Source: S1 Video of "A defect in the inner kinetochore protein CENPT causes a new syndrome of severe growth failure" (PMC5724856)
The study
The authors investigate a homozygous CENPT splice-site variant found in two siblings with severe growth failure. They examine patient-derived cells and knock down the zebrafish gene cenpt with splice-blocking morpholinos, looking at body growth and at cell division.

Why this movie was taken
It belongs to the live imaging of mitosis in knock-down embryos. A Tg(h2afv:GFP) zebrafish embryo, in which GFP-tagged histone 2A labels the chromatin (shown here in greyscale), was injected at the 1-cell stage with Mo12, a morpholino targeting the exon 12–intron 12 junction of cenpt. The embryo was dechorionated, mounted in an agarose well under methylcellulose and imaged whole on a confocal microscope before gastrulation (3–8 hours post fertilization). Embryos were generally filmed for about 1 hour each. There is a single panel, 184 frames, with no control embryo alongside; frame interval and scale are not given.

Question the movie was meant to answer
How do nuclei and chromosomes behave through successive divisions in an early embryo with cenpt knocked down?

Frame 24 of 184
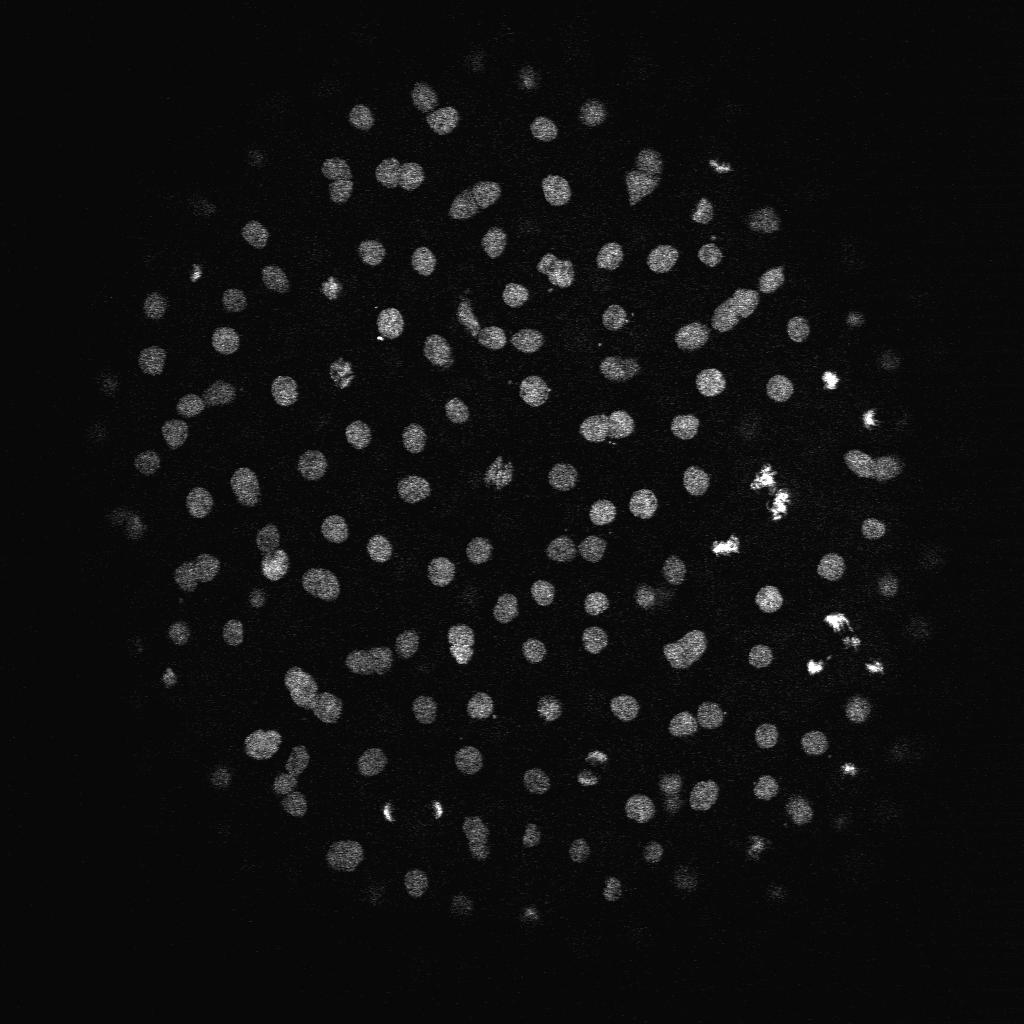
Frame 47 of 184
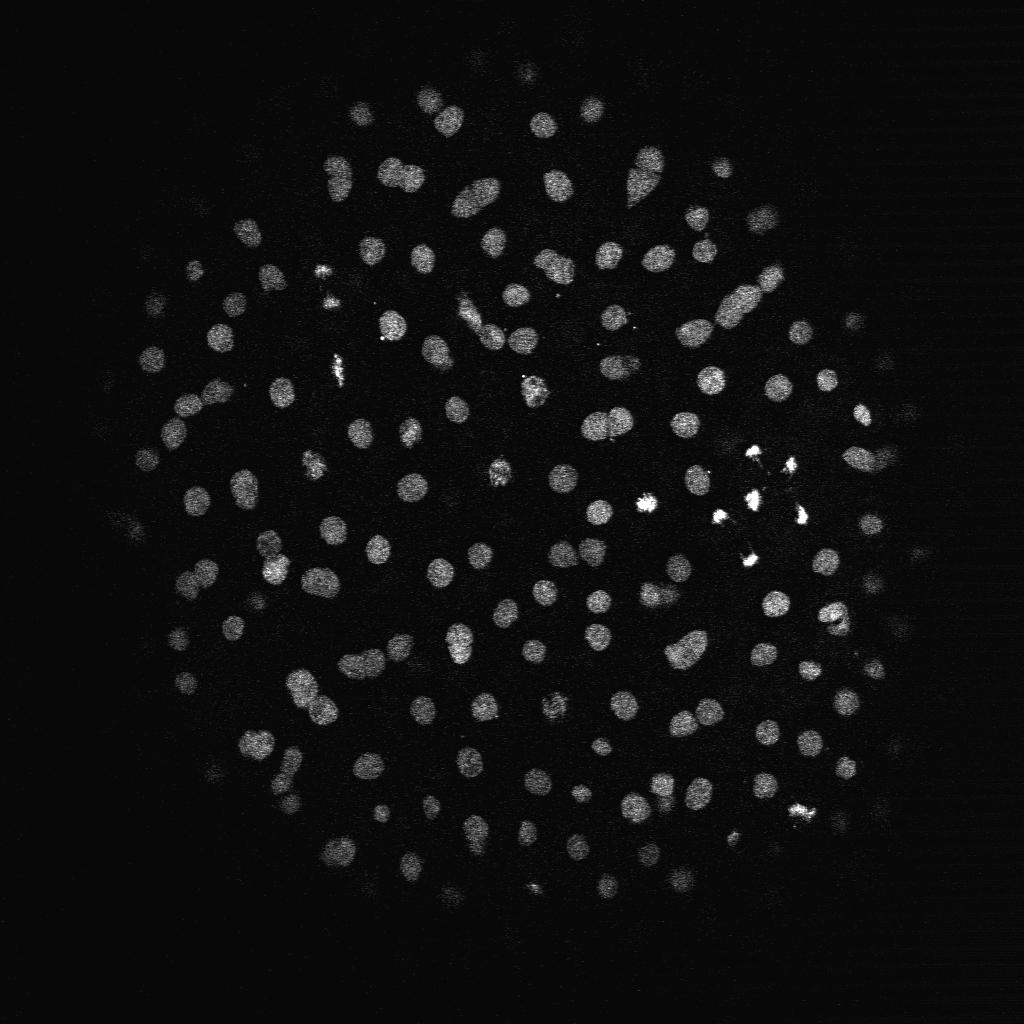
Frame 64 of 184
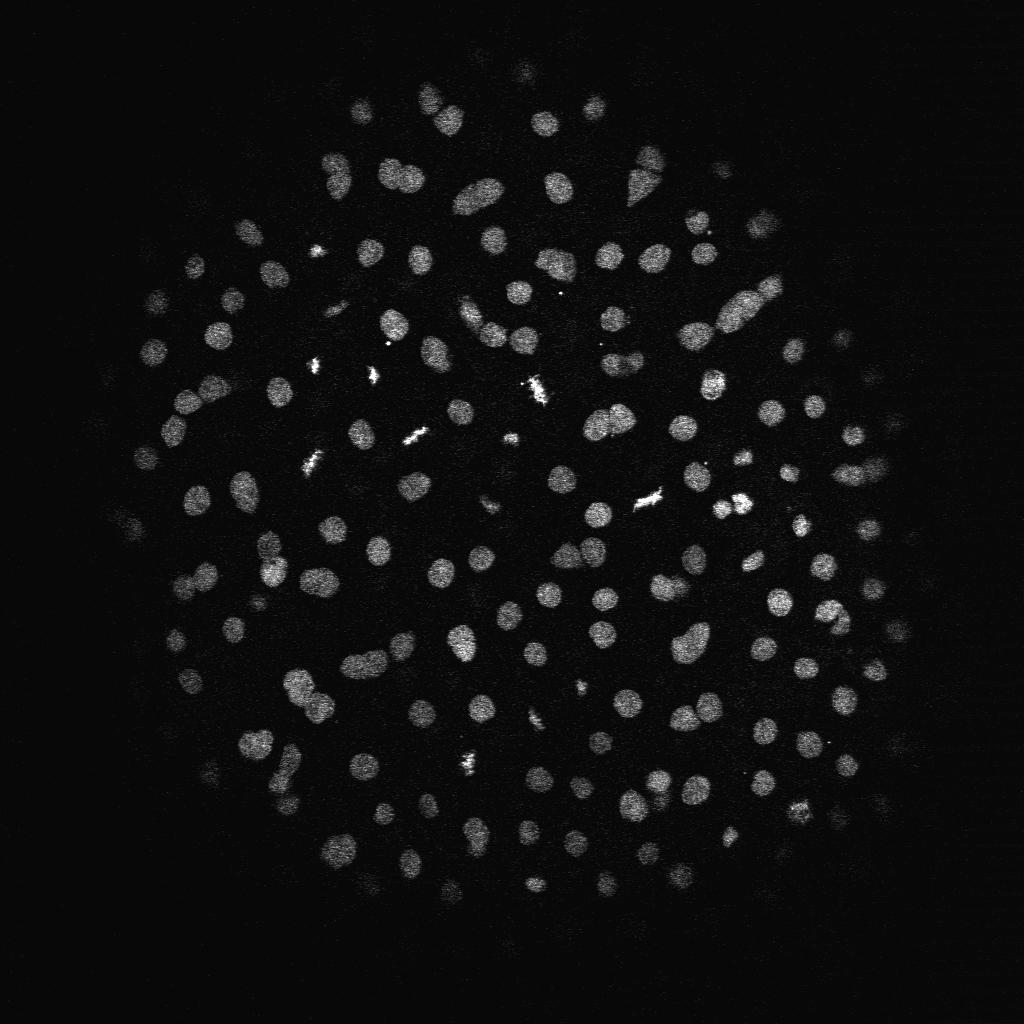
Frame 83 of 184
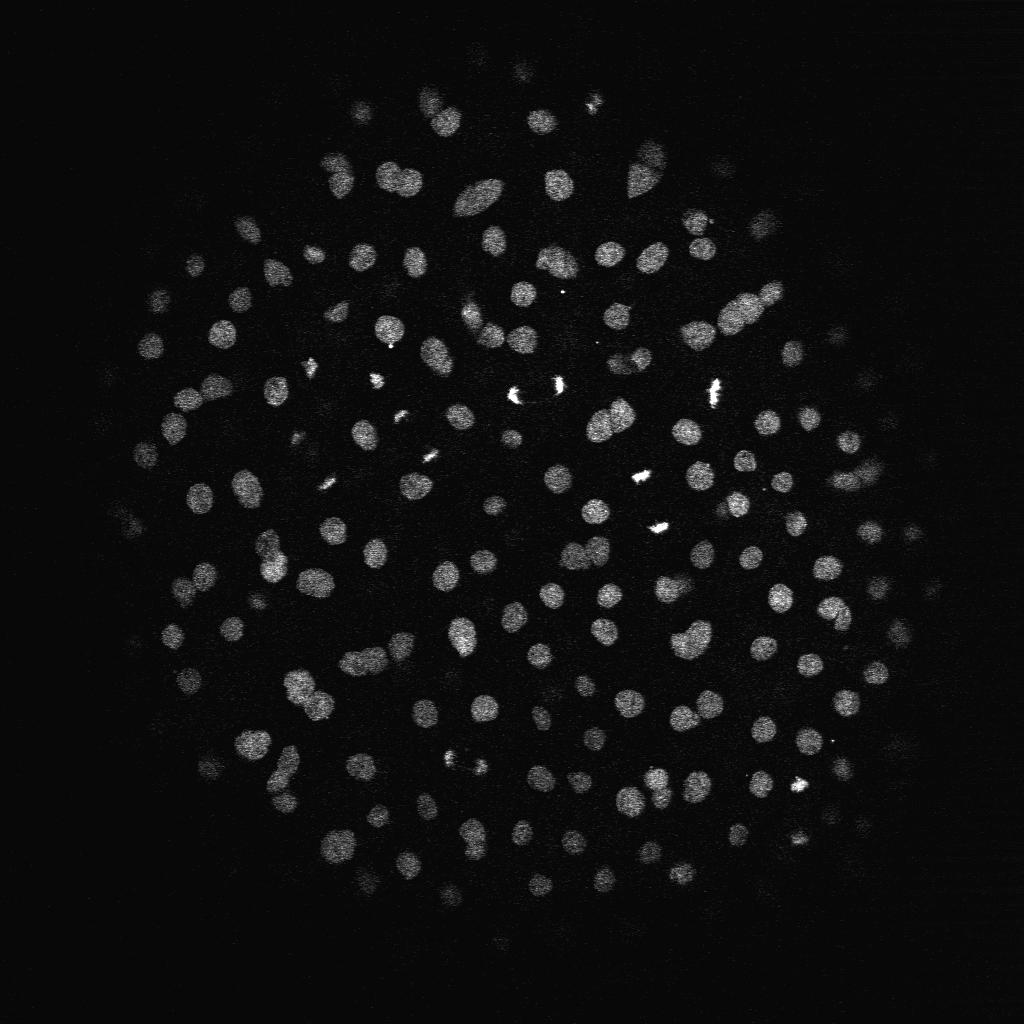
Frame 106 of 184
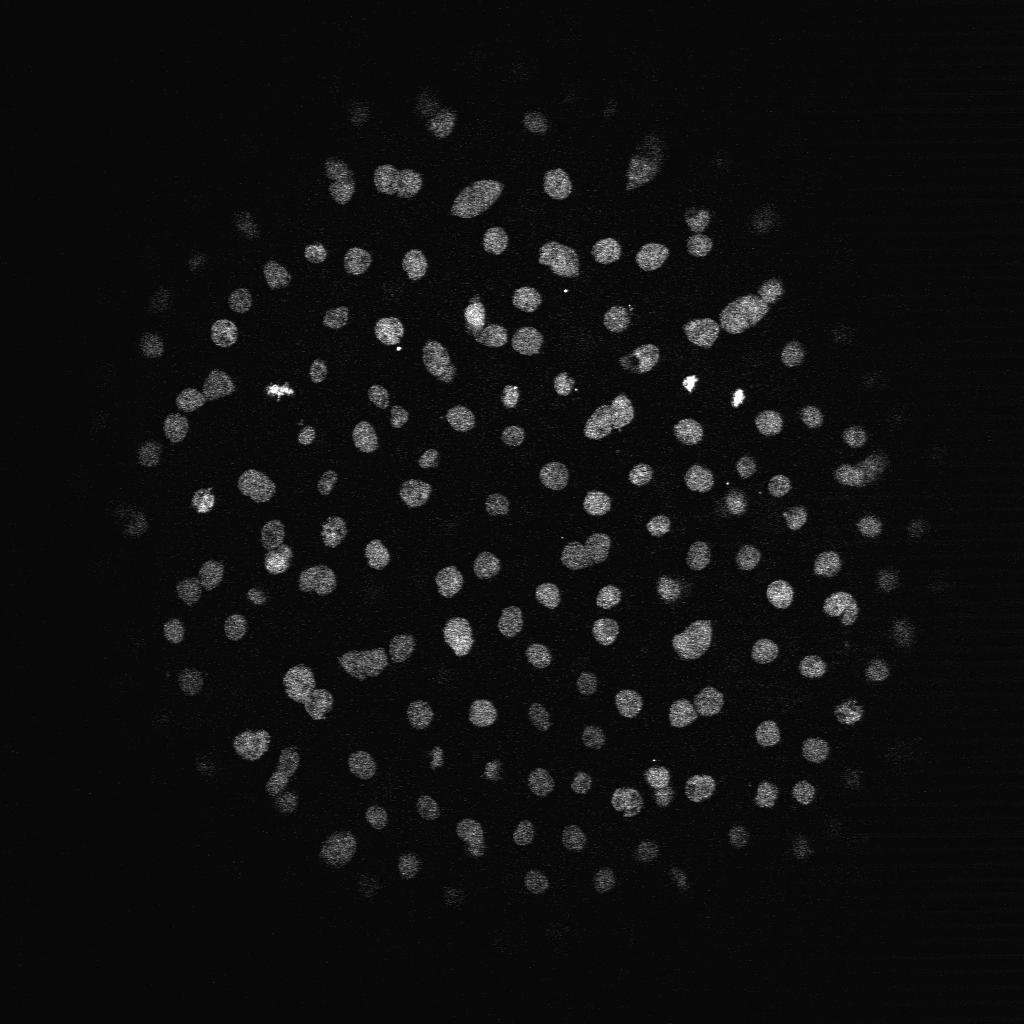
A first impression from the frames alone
Three neighbouring nuclei share an anaphase clock, and products of different spindles then form a lasting bilobed nucleus. Seen: the two paired bodies and the adjacent large nucleus condense a few frames apart (frames 6-21), yet all three plates open by frame 37 and have parted by frame 42. By frames 58-64 one mass from the four-way division touches one mass from the neighbour's division. One partner then dims behind the other (about 84-120), and a larger, notched nucleus occupies the site from about 141 to 183. Inference: the three nuclei may lie in one common cytoplasm, where staggered entry is brought to one anaphase and nuclei from separate spindles can meet. That would show the movie making a bilobed nucleus in real time, so the bilobed nuclei present at frame 1 need not be failed splits of one chromosome set. Overlap in depth or chance timing could mimic this.

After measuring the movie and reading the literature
Daughters of two separate divisions form one lobed body
In one zebrafish embryo with cenpt knocked down, daughter nuclei of two separate neighbouring divisions twice moved together and stayed joined side by side as a lobed body to the end of the film, but the film cannot show whether they fused or shared a cell, and it does not establish a shared division clock.

No membrane, envelope or depth marker was filmed, so neither shared cytoplasm nor fusion can be tested here. The shared anaphase clock could be tested, and it is not supported.

What is seen is clear. Near the right margin a touching pair and a large nucleus beside it condense about four frames apart and open at frames 36 and 37. The pair makes four masses. The largest, already notched, and the nearer daughter of the neighbour then close from about 38 to 20 px, while that daughter moves away from its own sister. They stay in contact to the end, about 120 frames, though the daughter leaves focus and returns.

I then asked how often this happens. Among 67 pairs of daughters from different divisions that came within 90 px, 2 made contact. The second is cleaner. Daughters of two bipolar divisions, with anaphases near 49 and 67, close from 52 to 24 px by frame 110 and stay at 19-22 px to frame 183. Both are in focus and equally bright, with no bright overlap but a shallow seam. Synchronous neighbours elsewhere stopped at 54-58 px. So a lobed body can arise from two spindles; one failed split is not needed.

The second case also counts against the clock. Its two divisions are about 20 frames out of step and still end in contact. The focal synchrony would arise in 10-14% of random pairs. If cytoplasm is shared in case two, it was probably joined after mitosis. Separate cells with pressed or overlapping nuclei remain a serious rival, at about 35%, mainly because the focal daughter changes depth and its lobe keeps a different brightness. I put common cytoplasm at the time of contact near 60% and envelope fusion near 20%.

The source shows a touching pair dividing together with a notched product (Fig 4F) and lists multipolar division and micronuclei; the passages read do not mention contact between separate divisions. The nearest opened work, on zebrafish Rab25, shows bridge regression and tearing that make dividing multinucleate surface cells. What is left as new is the tracked pairing of nuclei from separate spindles, twice in one cenpt-injected embryo. With no control film, neither its cause nor its dependence on cenpt is tested.

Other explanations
1) Nuclei of two separate cells, pressed together or overlapping in depth (about 35%). For: focal B dims and returns, overlap is bright, lobe intensities differ; asynchronous mitoses in case two. Against: case two shows equal focus and no overlap brightening, and both contacts last to the end. 2) Chance synchrony: adequate for the focal timing. With 22 other mitoses (23.2 +/- 1.8 frames) an entry lag of 4 becomes an exit lag of 1 or less in 10.7% of random pairs; 11.2% if the excluded 18.4-frame mitosis is added; 14.3% using early mitoses only. Other neighbours diverge from 0 to 5 frames or hold within 2. 3) The focal final notch comes from A alone (partly true): A was notched beforehand and its area grew from about 260 to 530. 4) Drift, saturation or splice (<3%).

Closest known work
Nearest: PMC8034978 (opened by passages). Zebrafish Rab25 mutants: surface-layer bridges regress or are torn open by neighbouring mitosis, giving mitotically active multinucleate cells, multipolar mitosis and arrays of bridge-linked cells. Same kind of cell behaviour with membranes imaged; different gene. Left as new: tracked contact of nuclei from two separate spindles, once with a fully bipolar/bipolar origin, in a cenpt morphant. PMC2686166 (passages): aurB loss gives multilobular and apposed nuclei, fixed, attributed to failed cytokinesis. PMC6602339 (passages): recounts that two spindles in fused mammalian cells enter anaphase synchronously (original Heasley 2017 not opened). PMC5374399 (abstract only): Drosophila haploid syncytial nuclei fuse.

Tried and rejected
Shared anaphase clock: not supported (10-14% by chance; second contact asynchronous). Fusion: not shown (mid-line 0.70-0.91 and focal brightness step). My earlier statement that no second merger existed was wrong; the census found one. Timing list: 24 of 29 automated measurements used. e3, e7, e10 and g1 were misread by the detector; the strips show e3, e7 and e10 with ordinary durations near 22 frames, and g1 began before a usable baseline. f19 (18.4) was a plausible value I had left out; adding it changes 10.7% to 11.2%. Drop-based anaphase for the neighbour (39.5) was a tracker error; area gives 37 and a 20.6-frame mitosis. Census limits: two mitoses failed segmentation, late tracks are short, and tracker distances after contact collapse (10 px), so the mixture fit was used for case two. Nearest-neighbour counts not used.

